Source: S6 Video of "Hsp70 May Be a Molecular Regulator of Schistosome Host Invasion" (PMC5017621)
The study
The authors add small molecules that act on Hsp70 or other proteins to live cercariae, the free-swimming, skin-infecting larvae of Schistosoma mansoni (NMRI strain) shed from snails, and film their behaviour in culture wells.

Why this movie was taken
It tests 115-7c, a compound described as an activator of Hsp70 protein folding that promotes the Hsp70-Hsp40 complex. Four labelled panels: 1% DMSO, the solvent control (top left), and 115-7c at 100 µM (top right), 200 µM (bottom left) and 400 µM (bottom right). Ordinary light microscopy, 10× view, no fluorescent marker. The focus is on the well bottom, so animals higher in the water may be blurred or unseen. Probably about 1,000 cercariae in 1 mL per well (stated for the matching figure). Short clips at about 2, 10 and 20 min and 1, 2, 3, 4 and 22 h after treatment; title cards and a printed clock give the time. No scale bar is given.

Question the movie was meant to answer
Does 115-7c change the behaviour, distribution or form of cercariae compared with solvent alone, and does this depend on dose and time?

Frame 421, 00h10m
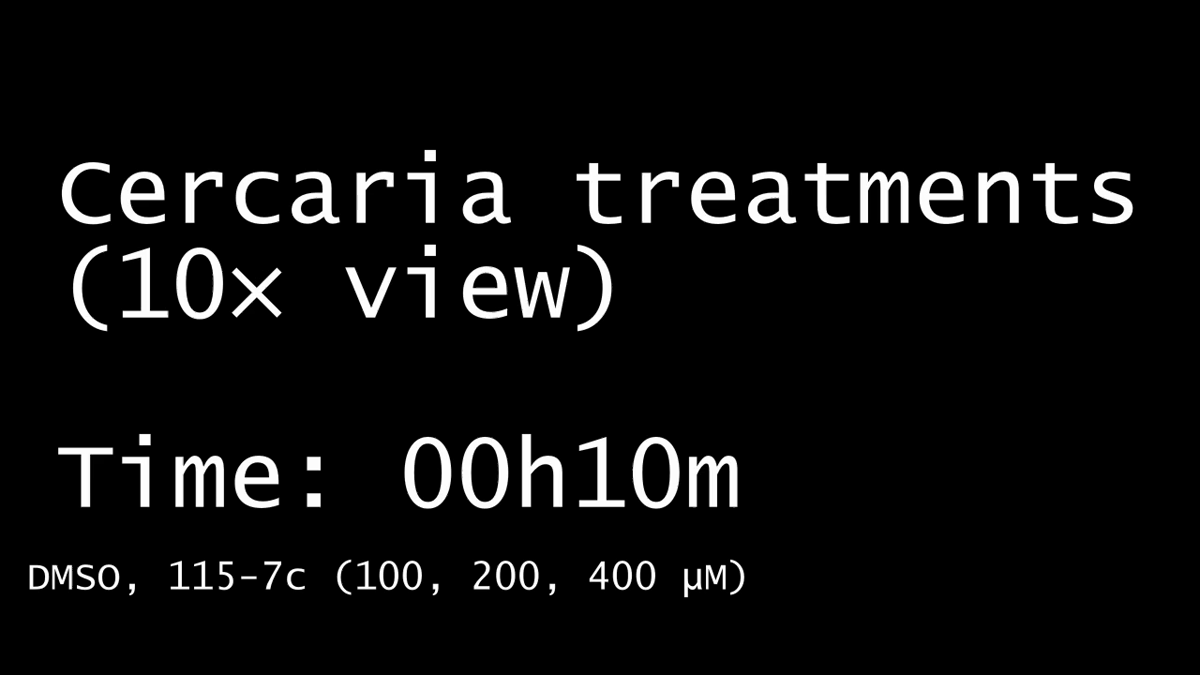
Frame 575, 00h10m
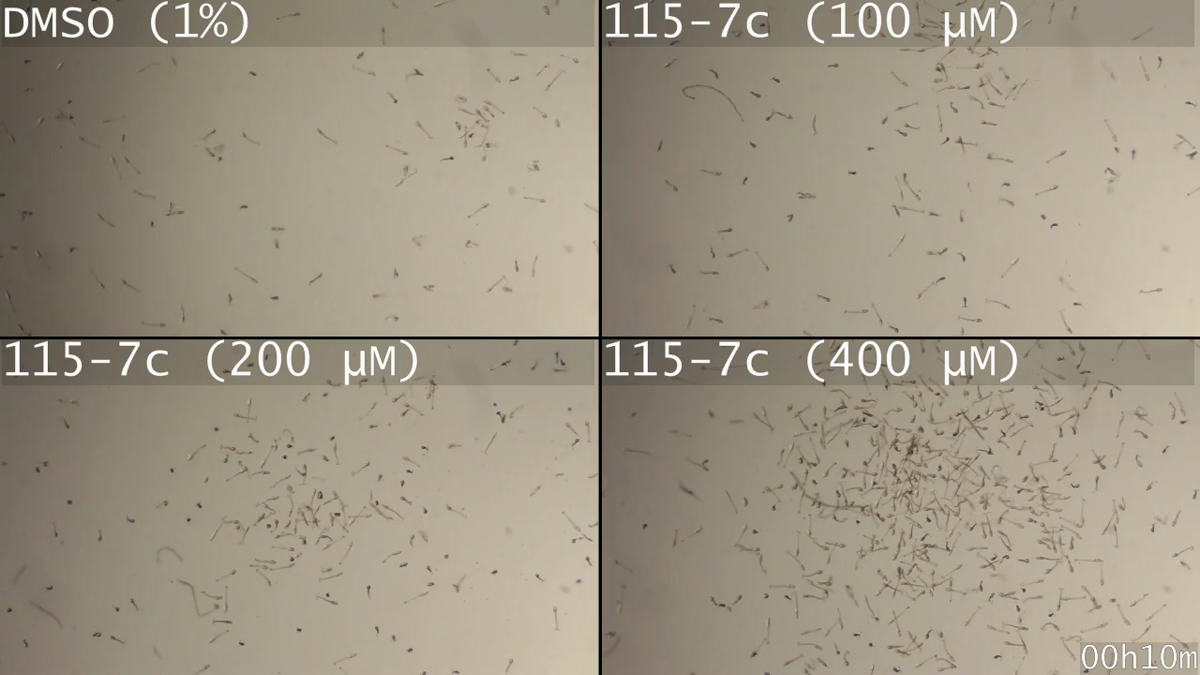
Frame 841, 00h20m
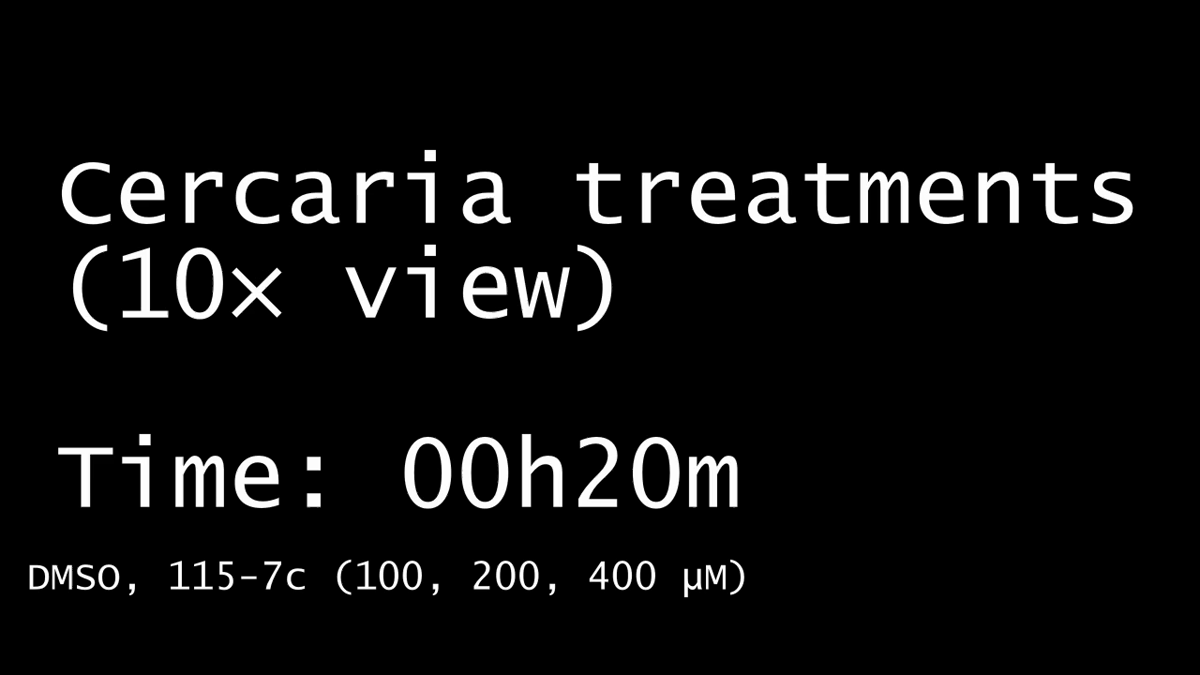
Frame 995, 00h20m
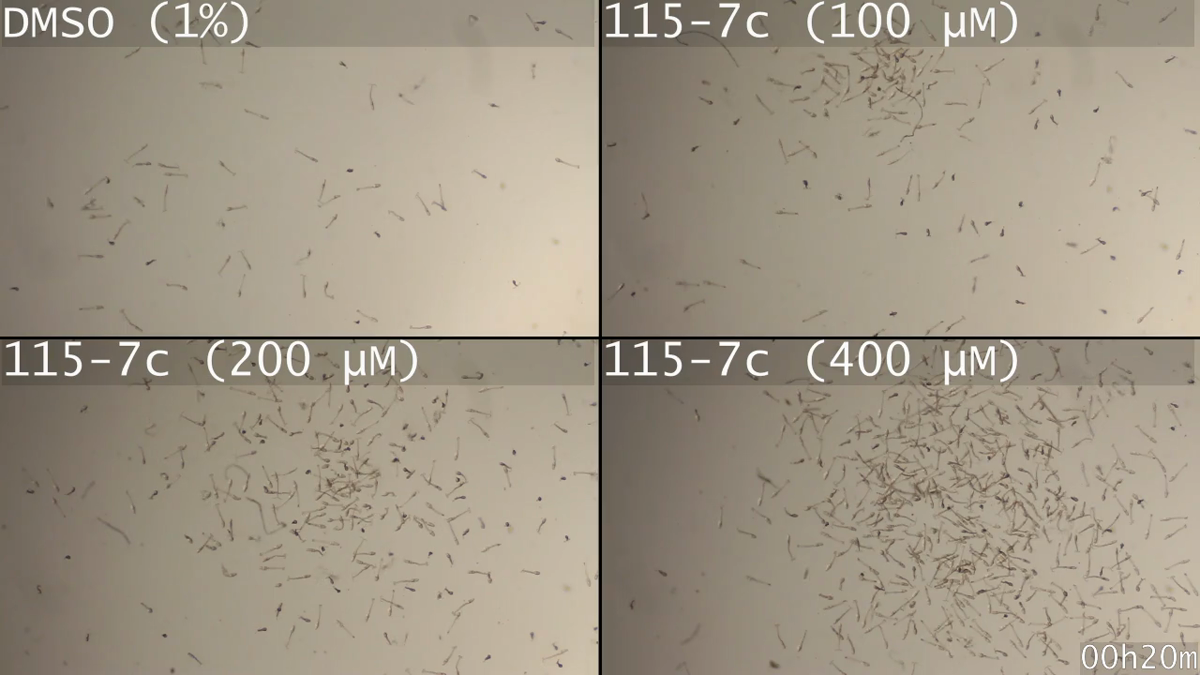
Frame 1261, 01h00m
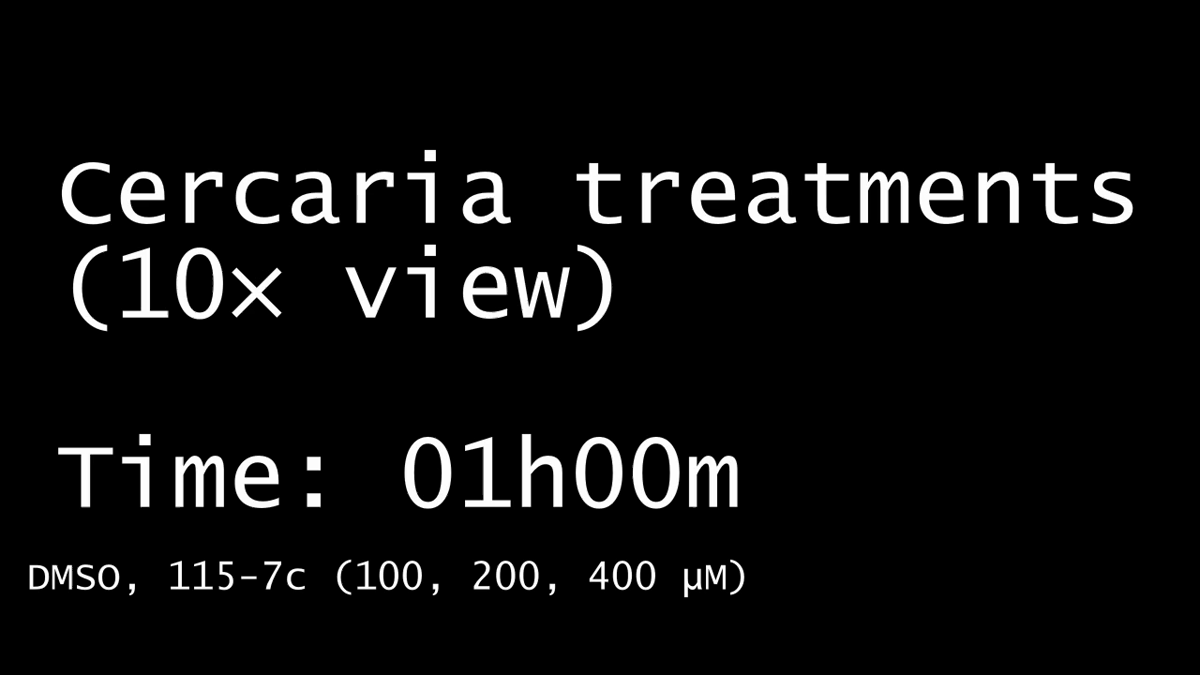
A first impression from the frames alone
Larvae gather in a dense crowd within 8 min while still motile. Seen: at 2 min the 400 µM larvae are scattered at about DMSO density; by 10 min a packed, overlapping crowd fills the middle of the view. Its members blur, turn and change neighbours about as often as traceable controls. Established: cercariae sink between tail bursts, and in other work arginine attracts them. Inference: paralysis and sinking alone should give still, evenly spread larvae. A motile crowd suggests bursts that carry larvae less far, a changed response to depth or light, attraction by released gland contents, or collection of weak swimmers by water movement. The speed makes new protein synthesis unlikely.

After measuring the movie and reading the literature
Treated larvae sink within minutes and bunch together
Within about 10 minutes of the highest dose of 115-7c, roughly five times as many moving schistosome larvae lie on the filmed well bottom, bunched in the view, but similar bunching occurs with an ineffective drug, some controls and dead larvae, so it does not show that they seek each other.

Missing tests come first. No killed larvae, whole-well view, gland stain or conditioned medium was filmed, and the gathering itself falls between clips. What is seen is a state at 10 min; its cause is inferred.

The state is real. At 2 min the four wells hold 64-67 objects each. At 10 min the 400 µM well holds an estimated 430 larvae and at 20 min 546, against 96 and 58 in DMSO, with the lower doses between. Half of the dark area lies in the best quarter of the view, where random placement gives 0.30. The larvae move: corrected 2-s turnover at 10 min is 0.40 against 0.29 in DMSO. It is lower than DMSO at 2-4 h and almost nil at 22 h.

Control larvae swim above the filmed plane, so the plain reading of more larvae is that they have come down. The authors report this for 115-7c as honing 'by 2 hours', and Fig 3E shows the central crowd. Onset by 10 min is a small refinement. In S8 the count also rises early (2 of 2 wells), but the tight crowd comes only at 3 h, so early tightness is 1 of 2.

The first reader argued that sinking should leave an even layer and that a motile crowd suggests a special response. Across the five movies that inference is weak. At 10-20 min bunching exceeds random in 8 of 8 clips of 115-7c, but also in 7 of 8 of MKT-077, which the authors call ineffective, and 3 of 12 of water or solvent. Six of seven nearly motionless wells at 22-24 h are bunched. The 500 µM MKT-077 larvae form a dense motionless pile. The 100 µM crowd at 20 min is as tight as the 400 µM one.

Several measurements go the other way. No control was bunched at 10 min (0 of 7), and over all times bunching is commoner with 115-7c (29 of 32 clips) than in controls (17 of 46), partly because more larvae make it easier to detect. Settled PES larvae at 10 min are evenly spread (two wells, 0.34), as are 115-7c larvae at 40 min in S8 and the still 400 µM larvae at 22 h. Sinking and bunching are therefore separable, and the motionless larvae may have gathered while alive. Variation between plates fits handling currents, convection or well shape, but none was measured. The search for inward flow was weak.

Verdict: observation confirmed; a special gathering response is not supported and not excluded. The settling and the crowd are in the source paper. No closer paper was found.

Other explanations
1. Attraction between larvae, for example to gland contents (about 10%). For: motile, more frequent bunching with 115-7c than controls, settled but unbunched PES larvae at 10 min bunch later. Against: bunching in 7 of 8 early MKT-077 clips; S8 crowd loosens at 40 min; no inward drift, a weak test in 9-s clips. Gland release untested.
2. Shorter or weaker bursts (about 15% as the cause of bunching; may help the sinking). For: turnover is about half of DMSO at 2-4 h. Against: not reduced at 10 min.
3. Changed response to light or depth (about 8%). The crowd is not at the brighter right side, against simple movement to light; otherwise untested.
4. View shift or focus only (about 2%). Against: dose order, equal counts at 2 min, rise repeated in S8.
5. Paralysis and sinking. Against at 10-20 min: turnover near control. Praziquantel larvae also settle and bunch (0.64 at 10 min) but still twitch (0.29), so they are not a fully paralysed control.

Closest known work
PMC5017621 (source, opened): same compound, doses, movie and settling, with the crowd shown in Fig 3E. What is left as new is the 10-min onset with dose order in one movie, and the count showing that bunching is not specific to 115-7c.
PMC9495596 (opened for aggregation, clumping, bottom, settling): neuropeptides change S. mansoni cercarial behaviour; no crowd in the passages returned.
PMC13480631 (opened for arginine, conspecific, aggregation; no match): review of attractants.
PMC4117452 (not opened, listing only): Hsf1 in cercarial glands, a different question.
Six searches of open titles and abstracts gave nothing closer.

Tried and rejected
First draft said dose controls only how many larvae are on the bottom and that anything settled collects; the full count does not bear this out and it was narrowed. Inward flow by block displacement: none found, but no positive case was shown and 9-s clips have little power. First script printed nothing; a flow script failed. Peak local density scales with count, so quarter-view share against random placement replaced it. The random test treats larvae as points and gains power with number. The 2-min 400 µM share (0.54) is inflated by fibres. MKT-077 dark area at 22 h is inflated by stain. Turnover in S8 is not chance-corrected.

